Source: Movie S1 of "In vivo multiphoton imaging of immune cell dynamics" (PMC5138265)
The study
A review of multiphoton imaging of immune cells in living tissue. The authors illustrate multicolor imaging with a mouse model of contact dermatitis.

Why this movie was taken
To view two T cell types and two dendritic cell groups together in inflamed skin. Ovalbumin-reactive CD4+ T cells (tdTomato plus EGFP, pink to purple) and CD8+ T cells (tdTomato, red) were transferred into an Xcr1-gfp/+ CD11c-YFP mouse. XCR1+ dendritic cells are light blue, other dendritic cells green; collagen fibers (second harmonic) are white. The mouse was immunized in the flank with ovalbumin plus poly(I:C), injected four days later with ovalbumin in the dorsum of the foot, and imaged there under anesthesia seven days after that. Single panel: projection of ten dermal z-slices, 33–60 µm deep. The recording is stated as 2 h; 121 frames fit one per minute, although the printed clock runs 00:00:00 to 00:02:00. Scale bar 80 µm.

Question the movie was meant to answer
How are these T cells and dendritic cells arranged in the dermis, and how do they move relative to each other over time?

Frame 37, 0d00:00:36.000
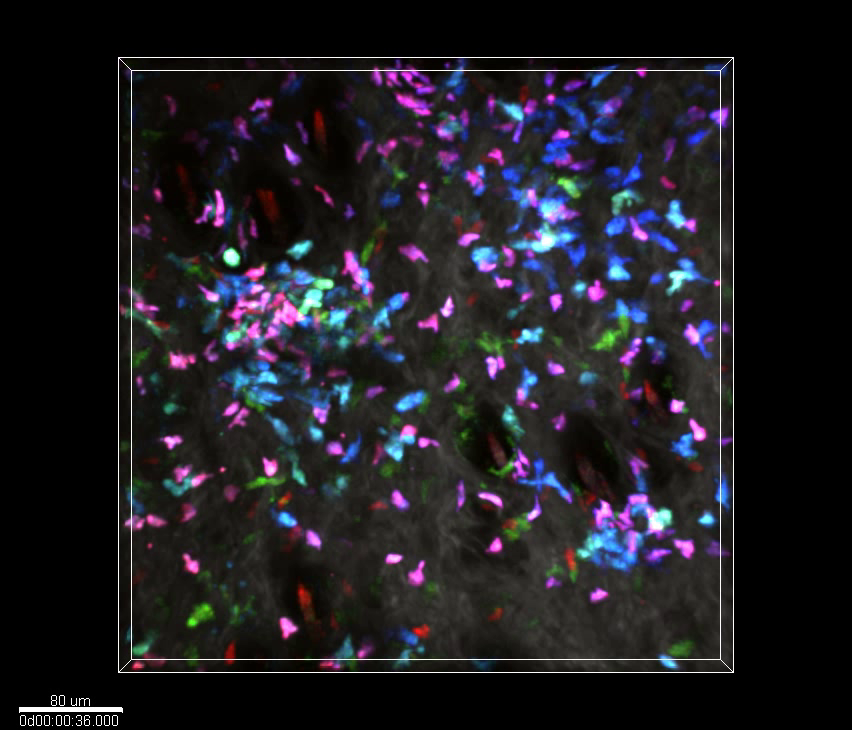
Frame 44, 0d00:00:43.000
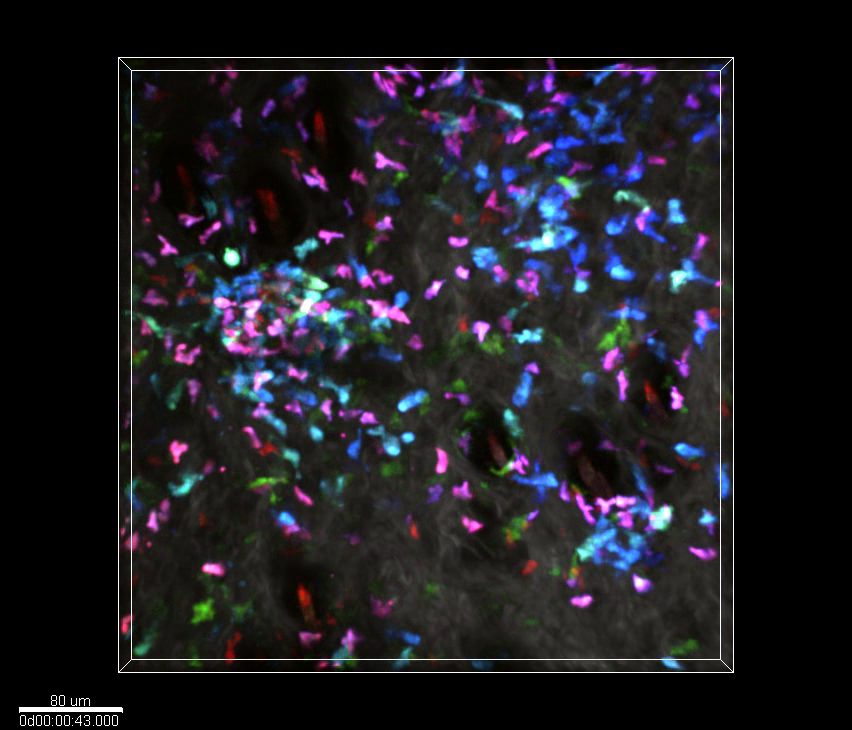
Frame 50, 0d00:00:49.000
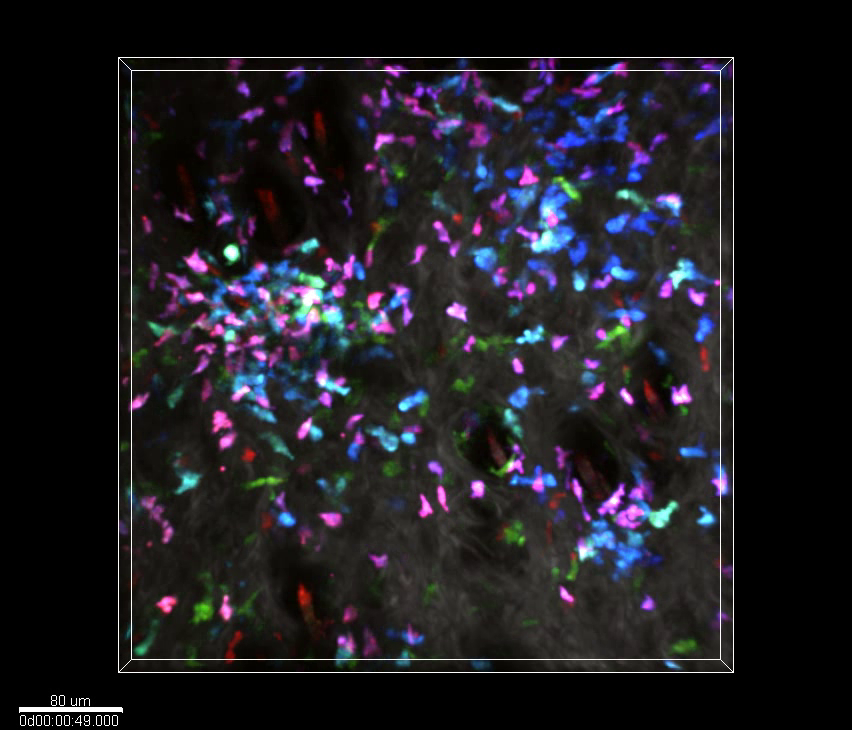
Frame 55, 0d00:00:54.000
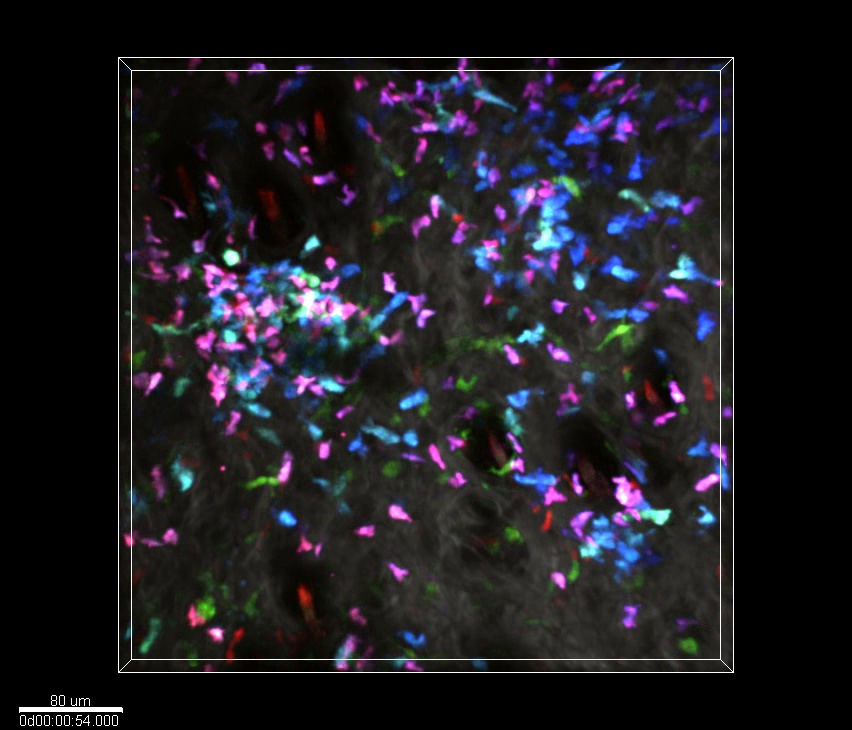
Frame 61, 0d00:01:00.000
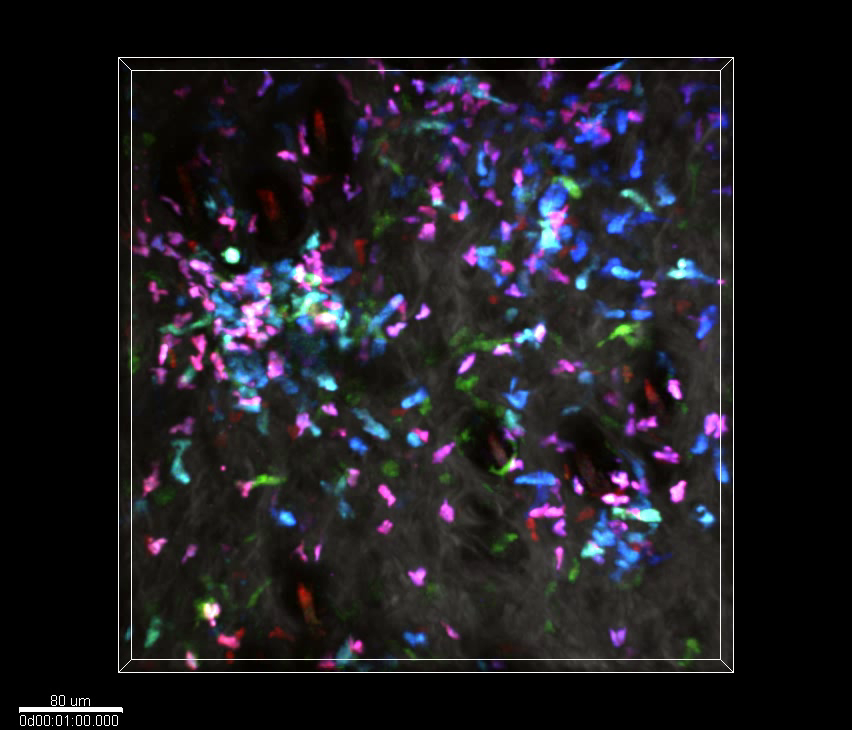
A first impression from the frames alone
Parked CD4+ cells appear to sit within follicle compartments, not just beside dendritic cells. Seen: at least one CD4+ cell stays next to the hair rod, in the collagen-free oval, from about frame 49 to the end, while CD4+ cells in nearby collagen travel tens of micrometres. Its outline still changes between frames, so it is unlikely to be dead. There is no obvious dendritic cell body on it. Established: skin T cells can lodge in follicle epithelium through epithelial adhesion and cytokines. Inference: early epithelial lodging is an alternative to antigen arrest for these long stops. Whether the cell lies in epithelium or in the sheath cannot be read from a projection.

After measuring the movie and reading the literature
A few helper T cells stall at follicles
In one patch of inflamed mouse skin, four helper T cell tracks stop for 45 minutes or more at the edge of hair follicles; three lie beside dendritic cells and one has almost none visible near it, so what holds them there is not known.

Tests that cannot be run come first: there are no single z-slices, no basement membrane stain, no antigen or calcium readout, and one mouse. So whether a cell is in epithelium, and what stops it, is untested.

What is seen: most CD4+ cells keep crawling, with a median step of 3.6 µm per frame in dermis outside follicles and clusters. The named cell at the right follicle does not. It crawls in from below, then stays within 11 µm in 73 of 73 frames from 49 onward, changing shape. Only frames 54–121 are certainly one cell, because another merges and leaves just before.

Four of 29 follicle-zone tracks stop for 45 frames or more, against 3 of 296 in other dermis (p=0.0015). The excess survives nine linking and zone settings and random shifting of the zones. It is still four tracks: without one, p is 0.0097; without two, 0.058. The middle-follicle track is probably several cells in turn.

Two parts of the first report fail for the named cell. Green dendritic cell processes flank it, and it lies on the collagen border rather than in the dark centre. Two other stops are also beside green cells, most clearly at the middle follicle, where a CD4+ cell overlaps a bright dendritic cell for about 50 minutes.

The fourth goes the other way. At an upper-left follicle a CD4+ cell stays in frames 10–80 (71 of 71 detected) within 9.1 µm, at the inner edge of nearly collagen-free space. Dendritic cell signal is within 3 µm in 4% of frames, or 39% with a lenient threshold. This is the reader's idea in a different place: 1 of 4, not the named cell.

Proximity to green is weak evidence of an antigen stop. Sampled wall positions are within 3 µm of green 71%, 89% and 21% of the time at the three follicles, and dwell does not correlate significantly with green distance. I give 0.45 to dendritic cell contact for most stops, 0.3 to lodging without one, and 0.2 to confinement.

Movie S2, above the same field, shows no parked CD4+ cell in the right follicle, but CD8+ signal at one side of it in 121 of 121 frames. The source paper does not discuss hair follicles. PMC4866325 already reports perifollicular CD4+ cells with antigen-presenting cells, but moving at normal speed; immotile follicular regulatory T cells are known (PMC8143438). What is left is a small near-stationary minority: a modest new case of a known kind.

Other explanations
1. Lodging in follicle epithelium or inner sheath without a dendritic cell. For: the upper-left cell, 1 of 4, in nearly collagen-free space with almost no visible dendritic cell. Against: 3 of 4 are beside green cells, the named cell is on the border, dim dendritic cells may be missed in that darker corner, and no z-slices exist. About 0.3 overall.
2. Physical confinement between collagen and follicle, with no specific signal. For: the cells elongate along walls; dwell is unrelated to green distance. Against: other CD4+ cells pass along the same walls. About 0.2.
3. Dying or fixed object. Against: arrival, shape change, and the upper-left cell's disappearance; a fixed speck (343,435) is present in 98% of frames. The named cell looks fragmented at the very end, so late damage is not excluded. About 0.05.
4. Relay of cells at one site: likely for part of the middle track and possible for frames 29–53 of the named cell; not for frames 54–121.

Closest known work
Nearest: PMC4866325 (opened): memory CD4+ T cells gather with antigen-presenting cells around mouse hair follicles, increased after contact sensitizer, without need for MHC class II. Same: cell type, place, company. Differs: perifollicular cells there were confined but as fast as others. Left as new: a near-stationary minority in the acute antigen response, 4 of 29 tracks in one field.
PMC8143438 (opened): regulatory T cells by follicles are mostly immotile in resting skin and 6 days after challenge. Same: immotile CD4+ cells at follicles. Differs: Foxp3+ cells.
PMC6440485 (opened): OT-II cells keep contacts over 30 min with more than 60% of peptide-pulsed dendritic cells, but only 5% with endogenous ones. Differs: inside lymphatics.
PMC4133397 (opened): IFN-γ+ effector CD4+ cells in dermis, some associated with follicles; CD8+ ones in epidermis and follicle epithelium. Differs: HSV, mostly fixed tissue.

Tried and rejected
My first draft said every stopped cell lay beside dendritic cells; checking the fourth track showed one that does not, so the claim was withdrawn. A strict green mask gave a 4.5 µm median gap and 10% within 2 µm for the named cell, and 0% for the lower-right cell; the pink halo hides neighbouring green, so wider masks were used, and contact distances depend on the mask. Random mask placement was rejected as a null because a moved mask can lie on green; positions around each wall were used instead and went against specificity. Green through the saturated pink core is not interpretable. The collagen profile over all frames was contaminated by the cell. Zones were drawn by hand after hot spots were seen; size changes and shifts partly address this. Tracks are crude and break in crowded clusters, which shortens dwell there. No repeated frames.

